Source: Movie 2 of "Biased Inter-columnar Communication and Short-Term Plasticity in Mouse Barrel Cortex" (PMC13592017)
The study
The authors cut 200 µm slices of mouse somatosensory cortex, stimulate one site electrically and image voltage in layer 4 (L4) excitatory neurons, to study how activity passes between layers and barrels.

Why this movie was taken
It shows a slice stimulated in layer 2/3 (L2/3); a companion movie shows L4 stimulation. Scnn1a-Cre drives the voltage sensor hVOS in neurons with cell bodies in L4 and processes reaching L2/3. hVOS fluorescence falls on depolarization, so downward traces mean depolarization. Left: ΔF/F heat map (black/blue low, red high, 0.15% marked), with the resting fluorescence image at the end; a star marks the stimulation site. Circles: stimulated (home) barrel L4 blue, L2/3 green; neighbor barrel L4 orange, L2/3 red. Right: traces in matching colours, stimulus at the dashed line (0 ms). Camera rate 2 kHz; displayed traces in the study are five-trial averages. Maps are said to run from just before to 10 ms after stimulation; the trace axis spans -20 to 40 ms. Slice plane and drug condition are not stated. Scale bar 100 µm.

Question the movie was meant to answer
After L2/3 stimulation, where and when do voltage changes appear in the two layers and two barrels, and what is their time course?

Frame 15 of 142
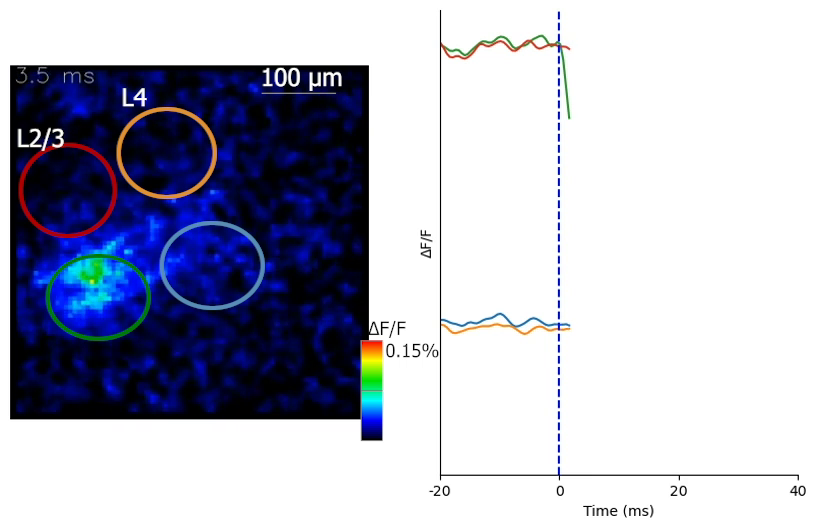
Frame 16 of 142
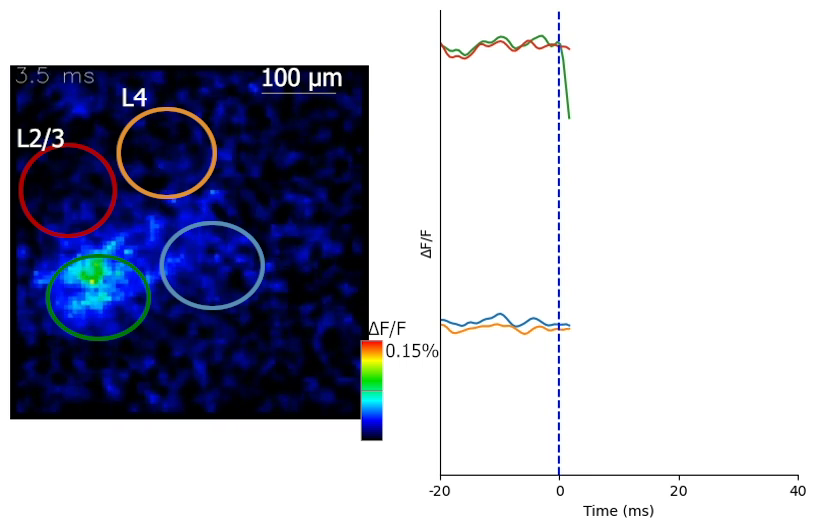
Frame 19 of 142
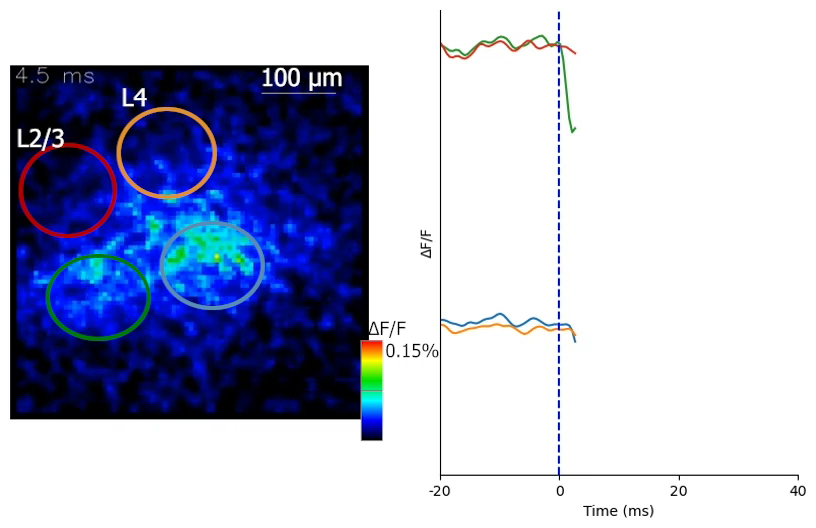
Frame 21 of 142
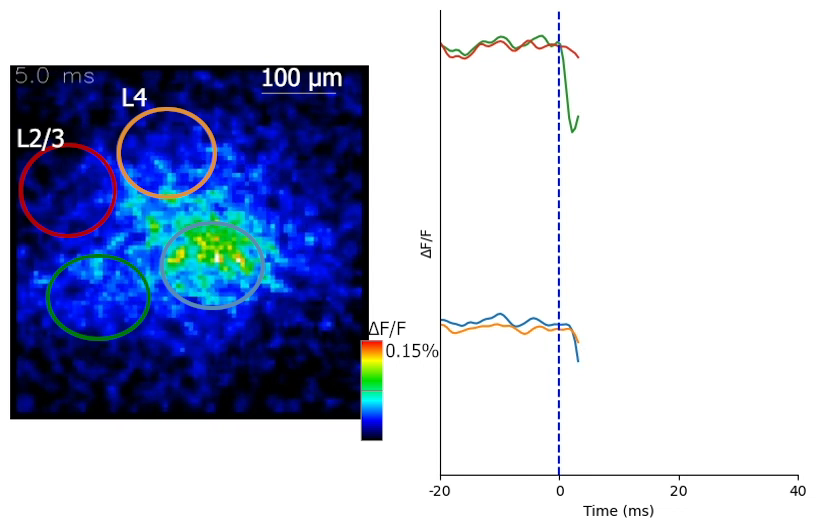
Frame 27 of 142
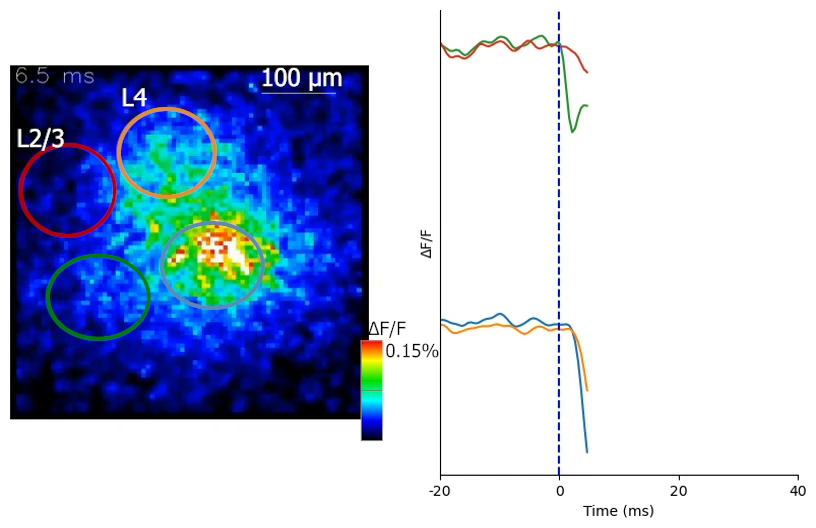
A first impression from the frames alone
Two L4 barrels are recruited almost together through a continuous bridge. Frames: depolarization crosses the border while home L4 is still building. Neighbor L4 trails by about half a millisecond in both rise and peak (near 6 versus 5.5 ms) and reaches about 60% of home's drop. Established knowledge cited in the notes: few L4 spiny axons enter the next barrel, and L2/3 contacts onto L4 spiny neurons are extremely rare (PMC3394394). Inference: the lag is short for spread by a conducted spike plus a synapse, so shock-fired axons may drive both barrels in parallel. The notes give a longer lag and a separate patch in the companion L4-stimulation movie, which argues against scattered light as the sole cause.

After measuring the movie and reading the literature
One upper-layer shock drives two barrels almost together
In one slice of mouse whisker cortex, a shock to the upper layers depolarizes two adjacent layer-4 barrels within about half a millisecond of each other, which the source paper already reports and attributes to backward-travelling spikes in layer-4 axons.

Depolarization first appears under the electrode in layer 2/3, then about two milliseconds after the shock in layer 4 of the home barrel, the border zone and the neighbor barrel almost together. This is one slice and one pair of barrels. Home reaches half its peak at 3.72 ms and the neighbor at 4.11; the peaks are at 5.47 and 5.98 ms, and the neighbor reaches 0.61 of home. The first reader's numbers hold, though the lag is no more than one camera sample.

What drives the two barrels is untested in this movie: no receptor block, cut or second stimulus site exists for this slice. Timing favours parallel drive from the electrode. The neighbor lies 53 µm farther from it than home, which at the paper's 104-131 µm/ms predicts the lag seen; conduction from home to neighbor would need at least 1.2 ms. Across both barrels, half-times follow distance from the electrode better than position along layer 4, and inside home the latencies fall toward the neighbor, so the wave does not start at home's centre.

Some measurements go the other way. Inside the neighbor alone, position along layer 4 predicts latency better (r=0.81 against 0.67). At equal distance from the electrode, home's two sides differ by 0.2 ms. The vertical delay, 2.7 ms over about 168 µm, leaves room for a synapse. The amplitude ratio is below the paper's mean of 0.97.

Blur is not the whole signal. A patch equally far from the hotspot on its other side has under a third of the neighbor's brightness, and the neighbor/home ratio drops from 0.64 at 6 ms to 0.40 at home's second peak. The hotspot moves 22 µm farther away by then, which weakens that second test. The bridge's continuity could be partly blur.

In the companion movie, with layer 4 shocked in another slice, the neighbor lags by 2.6 ms at half-peak.

None of this is new. The movie's legend says the unstimulated regions are activated near-simultaneously, and the Results say antidromic conduction reaches both barrels nearly simultaneously, then a synaptic wave. In the authors' other slices AMPA blockade spared amplitude but shortened the response, and latency did not differ significantly between barrels in seven slices. They also note smooth propagation along layer 4 without the jump seen with layer 4 stimulation. I read text and legends; only Extended Data Fig. 7-1 could be viewed, the main figures were refused. The preprint agrees. The finding is real and is the stated purpose of the movie.

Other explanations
1. Light blur from home (about 0.05 as main cause; some contribution likely). Against: an opposite patch at equal distance has 0.109 vs 0.357, and neighbor/home is 0.64 at 6 ms but 0.40 at 11 ms, at home's second peak. For: the hotspot moves from 144 to 166 µm away between the two waves, which weakens the second test, and the rise in ratio up to 6 ms also follows from the lag itself. Light spread was not measured, so the bridge may be partly blur.
2. Spread along L4 from home to neighbor (about 0.1). For: order inside the neighbor. Against: 0.4 ms lag, border zone not later than home centre, reversed latency gradient inside home; in L4 stimulation the lag is 2.6 ms.
3. Parallel monosynaptic drive onto both barrels as main cause of the first peak (about 0.2). For: the 2.7 ms vertical delay. Against: NBQX spares amplitude in the paper's slices; L2/3 contacts onto L4 spiny neurons are extremely rare.
4. Passive spread from the electrode (about 0.02). Against: L4 begins about 2 ms after the shock.

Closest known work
PMC13592017 (source, opened): nearest; same movie, observation and explanation. What is left is only this slice's 0.4 ms lag and its distance account, a detail.
PMC12637616 (preprint of the source, passages opened): same claim, 'simultaneous L2/3→L4 antidromic conduction and biphasic responses'.
PMC3394394 (passages opened): a small fraction of L4 spiny axons enter neighboring columns and L2/3-to-L4 spiny contacts are extremely rare. Anatomy and connectivity, no imaging.
PMC11175493 (search result only): same sensor, but in PV interneurons.
PMC3907706 (search result only): voltage-dye imaging of thalamocortical stimulation; different input.

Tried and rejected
- Blur as sole cause: equal-distance opposite patch and second-peak ratio; rejected as sole cause, not as a contribution.
- Wave starting in home L4: latency gradient inside home runs the wrong way.
- Distance from the electrode as a complete account: rejected; inside the neighbor, position along L4 fits better, and at equal distance the two sides of home differ by 0.2 ms.
- 3 SD onsets for orange traces, and Movie 1's orange points at 0-1.5 ms, discarded because line crossings and the dashed line corrupted them.
- Movie 1's heat-map values not used: my colour-bar crop missed its bar.

